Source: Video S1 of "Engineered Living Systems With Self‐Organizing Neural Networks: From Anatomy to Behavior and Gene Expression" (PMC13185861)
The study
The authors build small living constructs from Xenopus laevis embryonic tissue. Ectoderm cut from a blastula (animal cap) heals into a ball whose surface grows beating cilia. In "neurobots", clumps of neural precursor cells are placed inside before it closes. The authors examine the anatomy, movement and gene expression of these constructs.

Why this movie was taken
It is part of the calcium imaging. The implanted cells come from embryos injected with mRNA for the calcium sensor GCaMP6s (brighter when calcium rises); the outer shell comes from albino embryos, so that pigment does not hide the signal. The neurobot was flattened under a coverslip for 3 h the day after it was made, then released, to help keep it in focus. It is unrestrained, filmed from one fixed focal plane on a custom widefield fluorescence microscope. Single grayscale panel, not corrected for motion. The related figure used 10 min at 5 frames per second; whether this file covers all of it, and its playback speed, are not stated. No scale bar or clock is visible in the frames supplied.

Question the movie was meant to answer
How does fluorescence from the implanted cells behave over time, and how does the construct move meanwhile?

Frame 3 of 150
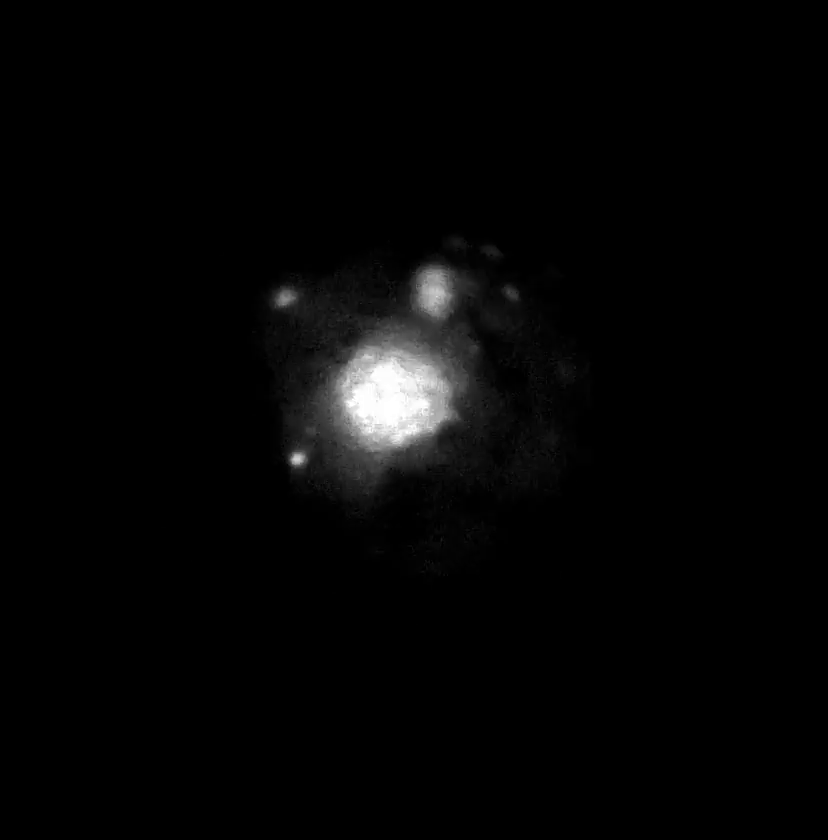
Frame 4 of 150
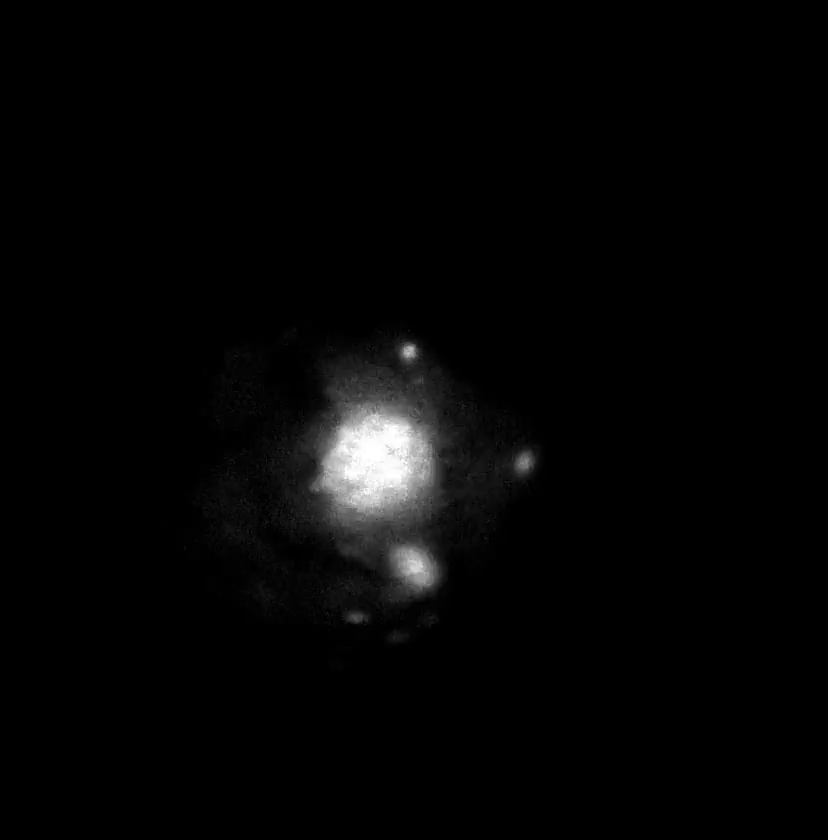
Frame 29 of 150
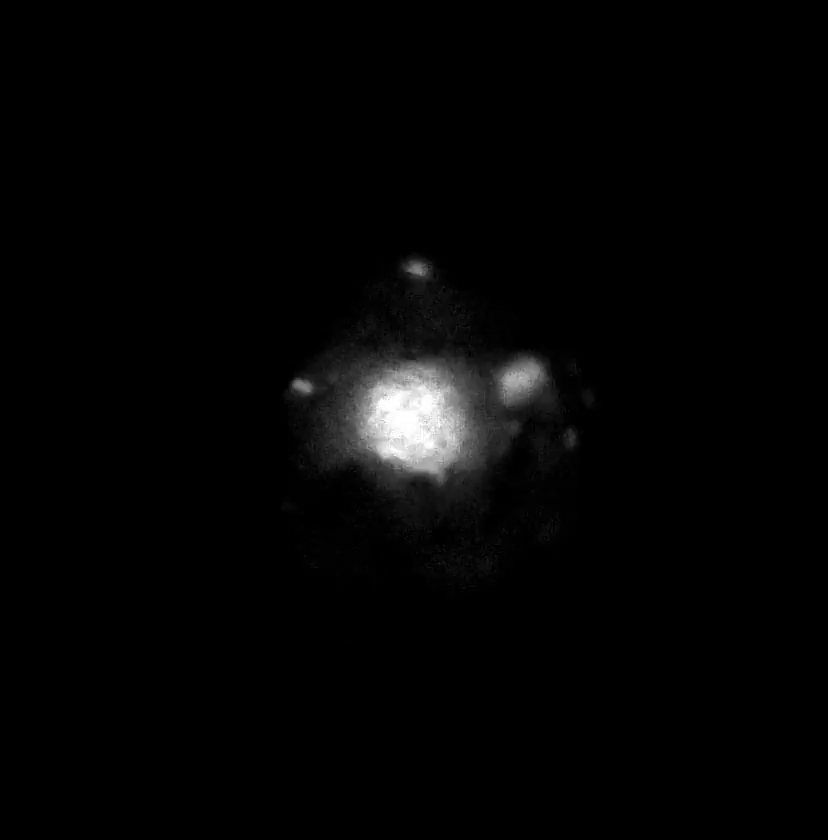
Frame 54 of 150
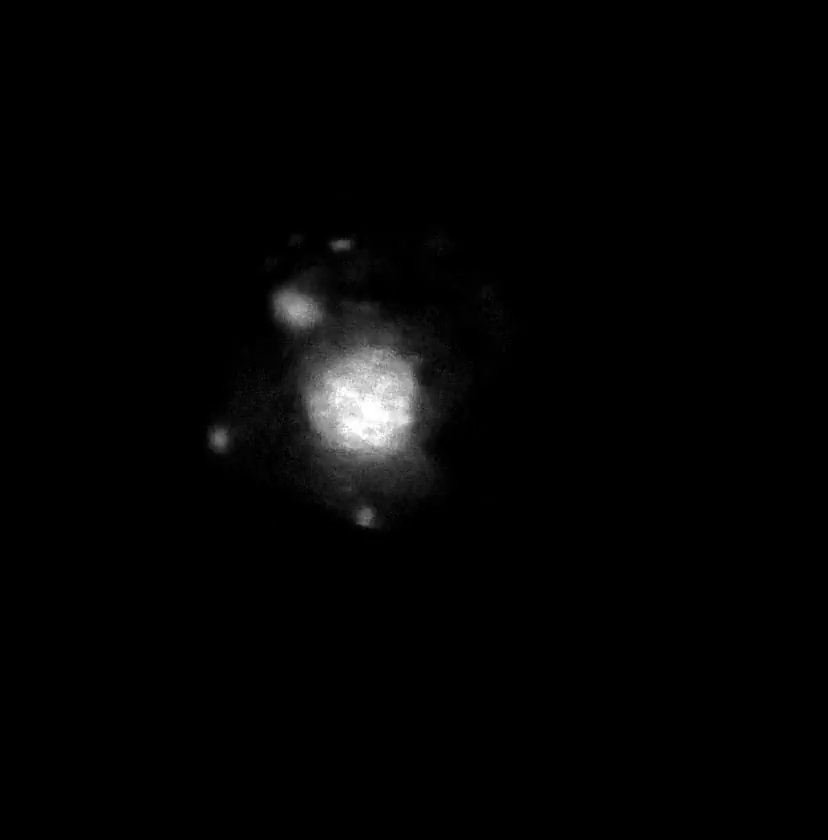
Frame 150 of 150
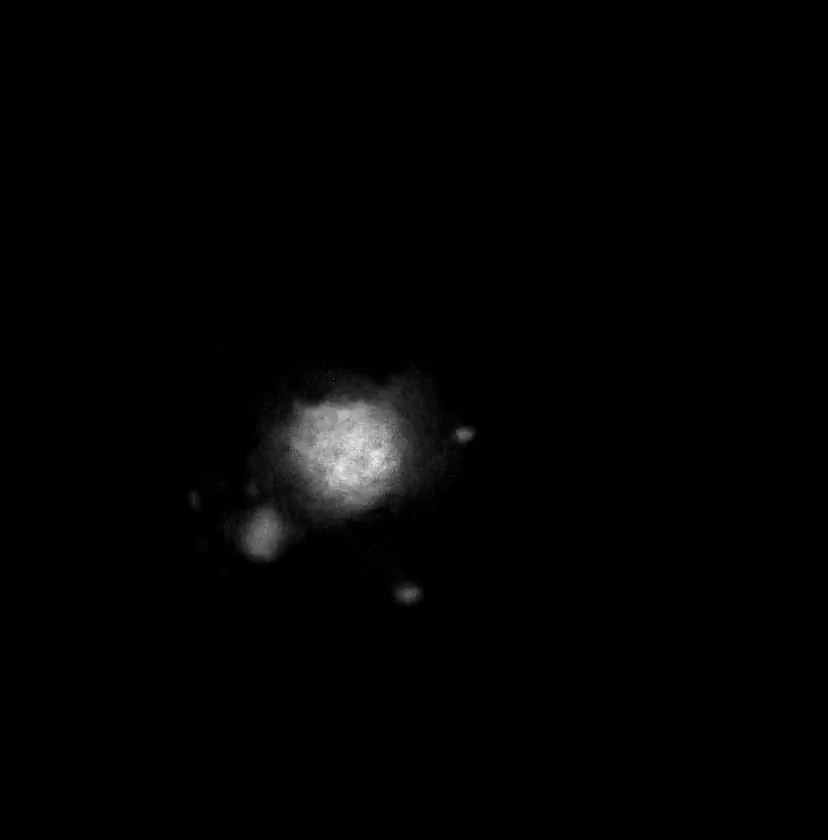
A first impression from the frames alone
A calcium rise widens across part of the core. Per-frame review (note 6) found a patch beside the protrusion brightening at frame 83, widening to about a third of the core by 87 and fading by about 93; the kymograph also has unusually bright core columns around then. A patch near the same place flashed at frame 21, so this edge may be a recurrent initiation site. Inference: a spreading intercellular wave, successive recruitment of cells, or one deep source whose scattered light looks larger as it brightens. These contact sheets skip the interval.

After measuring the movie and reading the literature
A neurobot's inner cells light up together
Once in a 10-minute recording of one swimming frog-cell construct, a patch of the implanted cells brightened with calcium for about 40 seconds and grew to about a third of the cell mass, an event the authors already plot as synchronized activity in two neighbouring spots; the order in which the parts lit up is hinted at but not established.

What is not settled comes first. There is one widening event in one neurobot. No drug test, optical sectioning or reference dye is available, and the file samples every 4 s (inferred from 120x speed-up, a check, at 30 fps). Cause and cell type are untested.

The event is real. After derotation, a lower-left patch of the implanted core is at baseline in frame 82, appears at 83, and at a fixed +30 threshold covers 37% of the core by 87 and almost none by 93. The seed fades by about 96. The peak rise, 89 grey levels, dwarfs quiet noise of about 4, and it persists across rotation angles. The half-maximum footprint grows from 1016 to 1743 px, although 54% of active pixels touch clipping, which exaggerates growth.

Is it one blurred deep source? Unlikely. Two spots 15 px apart inside the patch fire separately, one at frame 21 and the other at frame 37, then rise together at 83-84. A single time course also fails to fit the lower-right zone, whose signal lingers (0 of 32 injections as extreme), though that zone is faint and the other unclipped zones do not differ. One component still carries 88-92% of variance.

Is it a travelling wave? Suggested, not shown. The upper-left zone lags by about a frame in an injection test using the bright template (0 of 32) and nearly so with an unclipped template (1-2 of 32), but not with a third (6-7 of 32), and mid-left does not lag. A separate bootstrap found no significant lag. Upper-left is the noisiest zone. The published 5-fps traces of two spots at this edge rise together by eye. Waves at embryonic-retina speeds (145-237 um/s) would cross the patch between frames. I favour joint activation of neighbouring units (60%) over ordered spread (30%).

The source paper holds the core of this. Fig. 4 uses this recording; its two blue regions lie on this edge, each with a solo transient and then an arrowed joint rise at the matching time. The authors call it synchronized and allow connectivity or chance. Video S2 is the same recording, so not a replicate. Patch area and unequal tails are not described in the passages read.

An outlying spot about 340 um away gave its largest flash at exactly frame 83: one post hoc coincidence.

Propagating and synchronized calcium events are well known in developing nervous tissue. Interest is low; the original 5-fps data could settle onset order.

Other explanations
(a) Genuine spread or ordered recruitment over about one frame, about 30%. For: onset correlates with distance from the seed (Spearman 0.74, pixels not independent). Onset fraction (mean of frames 83-84 over plateau) is 0.12 and 0.18 in two overlapping upper-left ROIs, against 0.70 in the bright zone: 0 of 32 quiet-window injections as low using the bright template, 1 of 32 and 2 of 32 using the unclipped edge template. Lower-right 0.40: 0 of 32 and 3 of 32. Against: mid-left is not delayed (0.60); using the lower-right template the upper-left delay vanishes (6 and 7 of 32); windows overlap, so few are independent; 12% of bright-zone samples are clipped, which biases that template early; a frame-resampling bootstrap found no significant lag (P of lag<=0: 0.42, 0.21, 0.26); upper-left is the noisiest zone; the paper's 5-fps blue traces rise together by eye. The injection test could detect a true one-frame delay in 41-56% of windows in upper-left and at least 88% elsewhere with the bright and edge templates, so faster spread stays untested.

(b) One deep source with scattered light, about 5%. For: 88-92% of variance in one component. Against: dissociated spots A and B, tight early footprints and the lower-right tail.

(c) Focus, tilt or illumination, about 3% for the whole event; it may contribute to the upper-left brightening at frame 87. Against: local, about 10 frames across many angles, also in the authors' traces.

(d) Fixed recurrent initiation site: 3 flashes at this edge (21, 37, 83) but only 1 widened, so initiation is not shown.

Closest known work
PMC13185861 (source; passages and Fig. 4 opened) is nearest: same event, two ROIs, called synchronized. Left as new: patch area over time, unequal tails, a hint of onset order.
PMC5209361 (passages opened), nearest outside paper: propagating activity in embryonic mouse brainstem from a recurrent initiation zone, partly gap-junction dependent, about 125-400 um/s; differs in intact hindbrain, repeated events, resolved speed.
PMC9988258 (passages opened): embryonic mouse retinal waves, including small non-propagating events and waves at 145-237 um/s, nearly abolished by a gap-junction blocker; differs in tissue, rate and pharmacology.
PMC6739638 (passages opened): human organoid-derived networks, individual then small-group synchronized calcium activity; dissociated culture.
PMC12988593 (passages opened): GCaMP6s transients in Xenopus neural plate cells depending on VGluT1; passages read do not report spread.
PMC13183324 (abstract only): calcium imaging did not reveal electrically coupled neurons in Xenopus tadpoles.

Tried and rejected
Onset-distance map alone: pixels not independent and the source clipped. Bootstrap lag test: no significant lag, but it breaks noise continuity and early threshold crossings widen it, so I added an injection test with contiguous noise; that result is template-dependent. SVD rank test: inconclusive. Angle-harmonic correction cut core residual only from 5.9 to 5.3. Single-event tails with the bright template: edge, upper-left and mid-left do not differ significantly, so only lower-right supports unequal decay there. Late right-side rise in frames 88-92 (+11 to +15, robust sd 3.0) not pursued.

